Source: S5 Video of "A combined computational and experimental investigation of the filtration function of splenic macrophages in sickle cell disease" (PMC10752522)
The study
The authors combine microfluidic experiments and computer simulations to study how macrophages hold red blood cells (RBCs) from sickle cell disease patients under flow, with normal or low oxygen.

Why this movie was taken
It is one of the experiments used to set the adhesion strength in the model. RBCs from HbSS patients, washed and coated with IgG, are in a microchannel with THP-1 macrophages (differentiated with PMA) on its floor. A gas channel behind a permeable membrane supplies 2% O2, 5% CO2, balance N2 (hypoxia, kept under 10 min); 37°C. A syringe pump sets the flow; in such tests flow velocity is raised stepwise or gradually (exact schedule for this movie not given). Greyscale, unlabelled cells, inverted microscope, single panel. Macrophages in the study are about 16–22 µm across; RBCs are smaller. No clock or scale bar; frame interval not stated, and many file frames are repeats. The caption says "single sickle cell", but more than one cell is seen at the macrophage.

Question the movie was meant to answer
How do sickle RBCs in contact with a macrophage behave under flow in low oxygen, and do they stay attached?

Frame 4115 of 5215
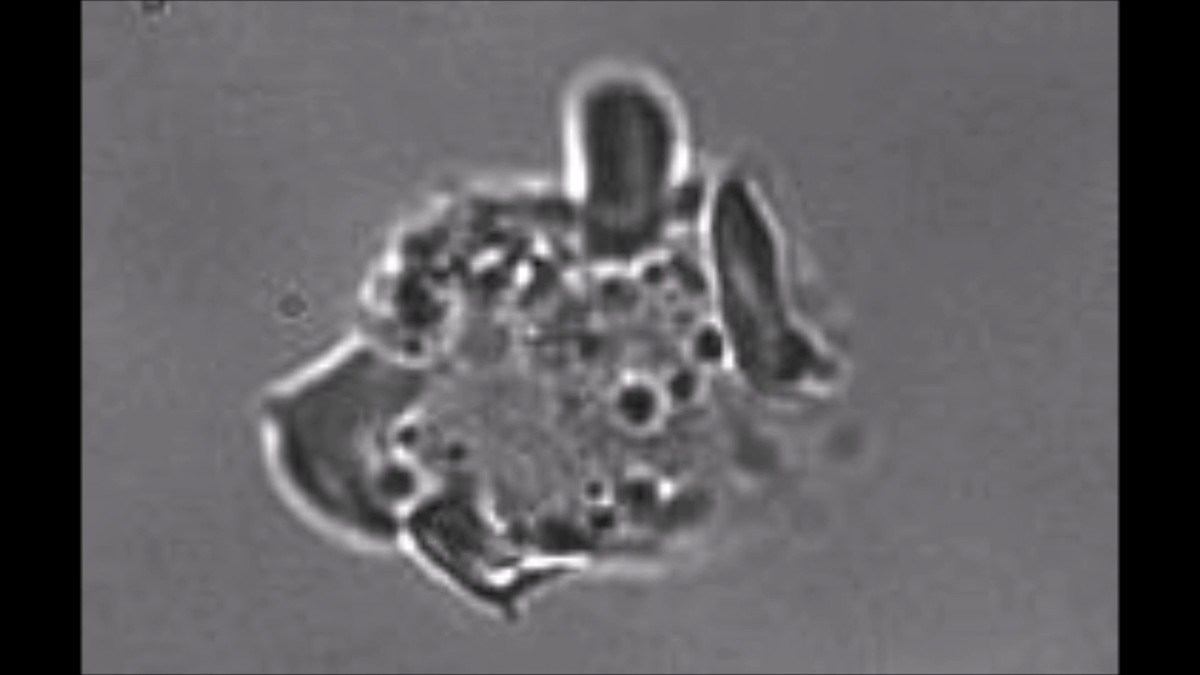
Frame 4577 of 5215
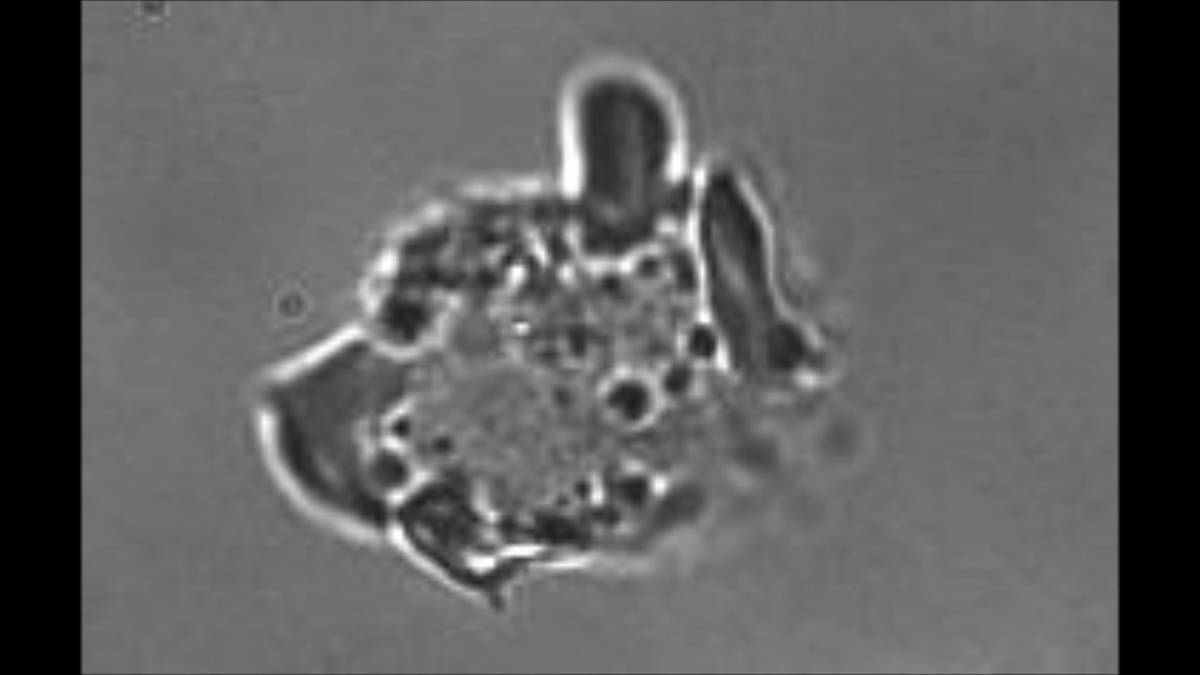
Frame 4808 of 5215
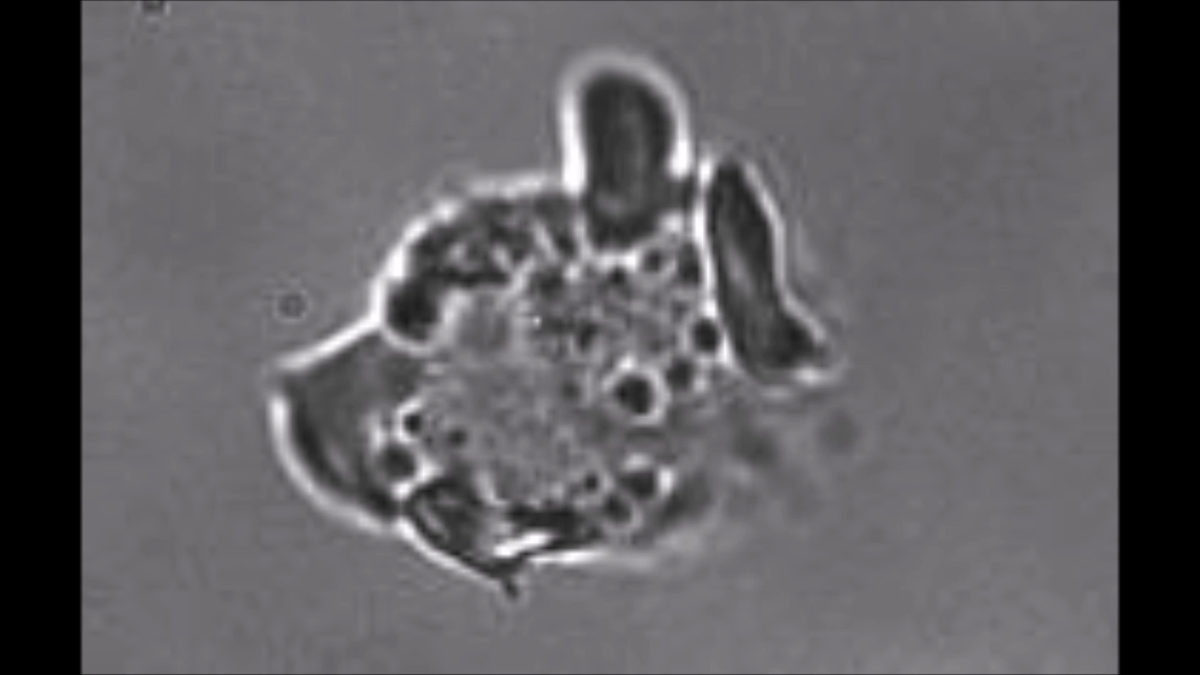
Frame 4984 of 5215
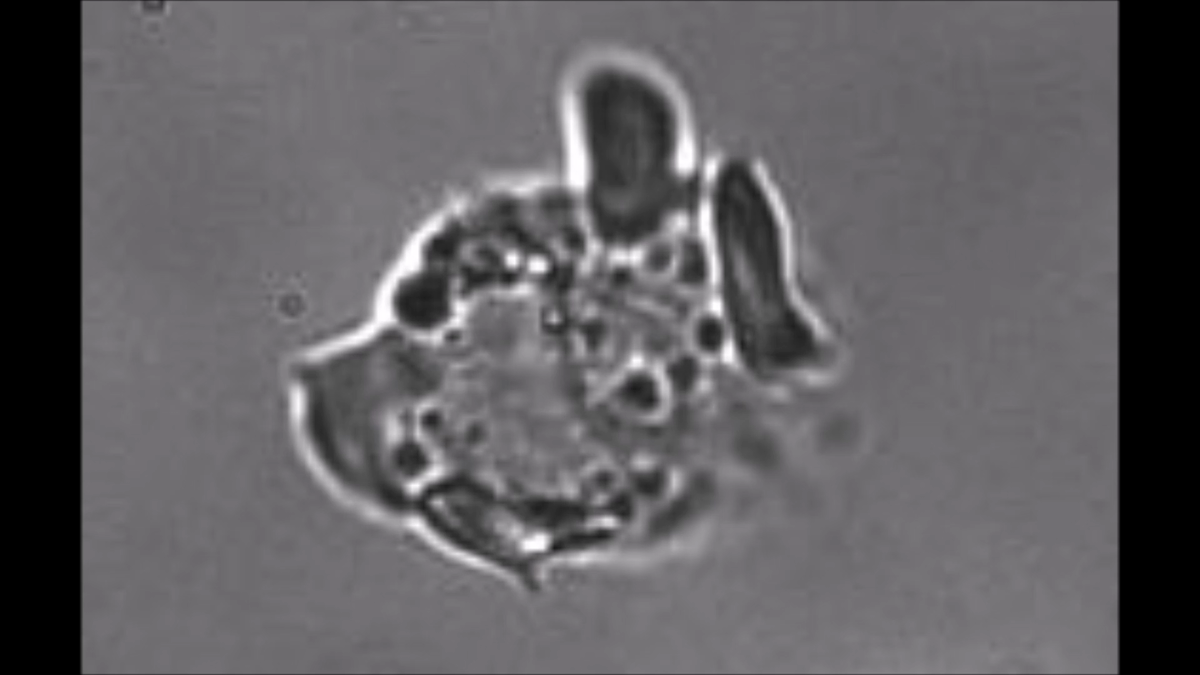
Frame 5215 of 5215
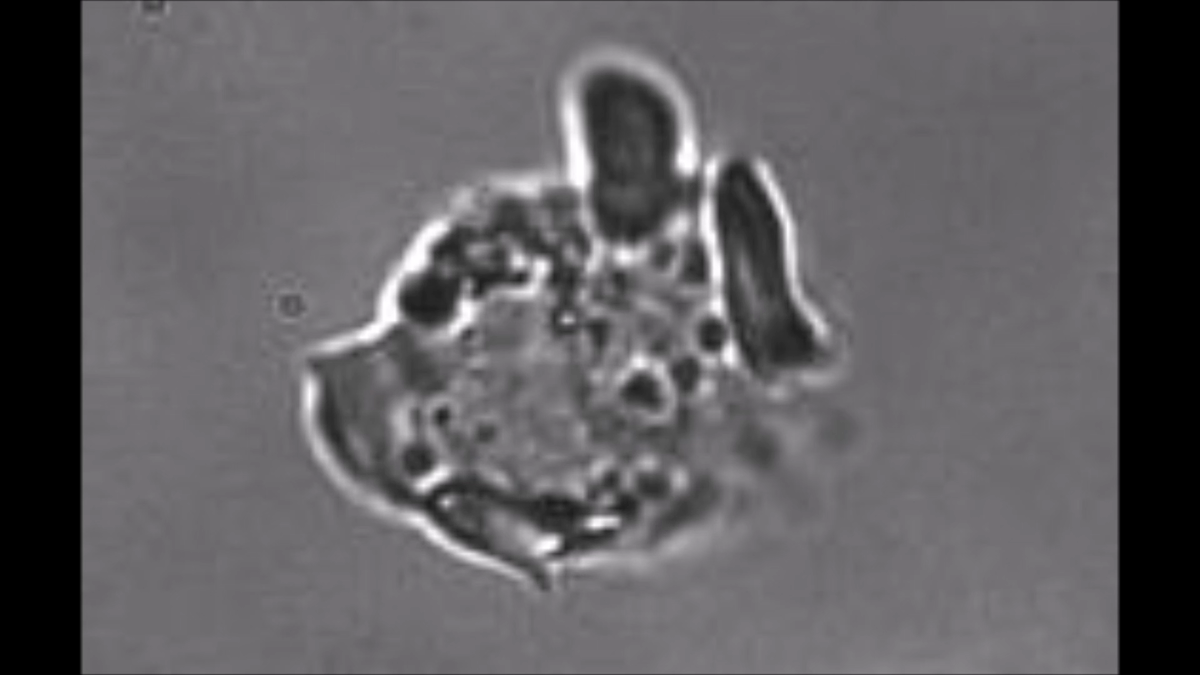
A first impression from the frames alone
After the recoil, the lower-left cell is drawn in past its position at 3642, before the flow rise. Seen: the cell's outer edge moves outward after the flow rise, stays out until about 4770, snaps partly back, then continues inward. By 5215 it lies slightly nearer the macrophage than at 3642, when the particle beside the cell was still resting. Its exposed width also narrows, while the upright and flank-held cells move little. Inference: passive recovery from the recorded load should not overshoot the earlier position, so local actomyosin pulling, release of older strain, or the cell tilting or sliding under the macrophage may add to it. This is the best candidate in the movie for active force on a held red cell.

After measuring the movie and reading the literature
Macrophage springs back, carrying its red cell
In one macrophage, the whole stretched cell and its attached red cells spring back quickly and then slowly, probably because the flow drops; active hauling of one red cell is neither shown nor ruled out.

The tests that would settle the cause are missing: flow was not recorded, no free particle shows it at the recoil, and there is no inhibitor or second macrophage. What follows concerns one macrophage and one event.

The recoil and creep are real. The lower-left cell's corner moves from x 270 to 282 px by 4807 and 314 px by 5212, while dust and a blurred body at the right barely move and sharpness is steady.

The movement does not belong to that cell alone. Ten of ten attached markers, five on four red cells and five in the macrophage, recoil together; neither of two references does. Movement ranges from 8 px at the upright cell to 51 px at the bottom cell's tip; the vesicle beside the lower-left cell moves 43.1 px and the corner 43.7 px.

The overshoot argument is weak because 3642 was not a resting state. From 3637 to 3655 the corner was moving inward by 18 px and adjacent vesicles by 14-15 px, and all went outward again by 3664. At 3619, before a cut, the left outline lay about 100 px further in. I infer an earlier recovery cut short. Going past 3642 therefore needs no active force.

Some measurements go against a purely passive reading. The corner ends 20 px nearer the central vesicle than at 3646; two neighbouring vesicles share only 13 and 8 px of this. Its slow movement is 31.6 px against 24.1 predicted from other markers, though its lower edge fits. Its outer edge retreats 47-62 px on four rows against 31-43 px for adjacent vesicles, and on one row this began before the unloading. Recovery is slower downstream than at the flank. But distance from corner to adjacent vesicles is nearly unchanged (130.6 to 130.4, 137.5 to 132.5 px), and the corner lies 82 px higher than at 3646, so tilt or sliding is a likely contributor.

I put 70% on passive recovery of the macrophage as main cause, 8% on active pulling of this cell and 10% on whole-cell contraction. None of these mechanisms was tested.

Five other movies gave no usable unloading event. In the paper I read passages and Methods, Figs 1 and 3, S2 and S3 Text; none mentions recoil, and macrophages are assumed immobile. The nearest paper I opened, PMC9963977, describes engulfment of sickle cells in this system, not recoil in the passages read. What remains is one descriptive example of known cell mechanics, useful as a caution that the macrophage itself deforms in such tests.

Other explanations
Main-cause shares: passive whole-macrophage recovery 70%; A 8%; B 10%; C 7%; drift, focus or red-cell relaxation under 5% together.
A. Active pulling or engulfment of this cell. For: slow unsaturated phase, about 7 px corner excess, unshared 7-12 px of overshoot, narrowing exposed edge. Against: starts with whole-body recoil; one adjacent vesicle keeps its distance and the other closes by only 5 px; the bottom cell's tip moves more. Untested without inhibitors.
B. Contraction of the whole macrophage after release. For: slow part is relatively large on the downstream side and not finished. Against: passive power-law or two-time recovery has this shape. Untested.
C. Tilt or sliding of the cell under the macrophage. For: corner rises 17 px, lower margin retreats before 4780, edge moves more than vesicles. As a contributor rather than main cause, about 40%.
D. Stage drift, focus or splice. Against, after 4789: steady dust, right-hand body and sharpness. For: these do weaken the 3642 comparison, which follows a cut and precedes focus changes.
E. Relaxation of the red cell itself. Against: neighbouring macrophage vesicles move 31-43 px too.

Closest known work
Nearest opened: PMC9963977 (passages read), the related THP-1/sickle red cell chip study. Same: red cells held on macrophages under flow and hypoxia; engulfment starts after about a minute and is faster for sickled cells. Different: no recoil after unloading in the passages read. What is left as new is only a descriptive example, in one macrophage, of recoil carrying its red cells.
Not opened, abstracts only: PMC8585483, macrophages actively constrict antibody-coated targets, measured by traction microscopy; PMC7029884 and PMC11935143, power-law cell rheology, the latter fitting creep with plastic terms; PMC9576269, viscoelastic deformation of suspended cells in shear flow.

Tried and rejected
Single-exponential recovery (poor fit). Dust as a stage reference: it is fixed to the optics, so the right-hand blurred body was used as well, though that may be attached material. Flow from background motion: no signal change at 4785. Row-profile edges failed on some rows where halos merged. Recoil control in S3 failed: too few matched patches. First load ran out of memory. My earlier wording that most of the overshoot is shared was too strong: 8-13 of 20 px.

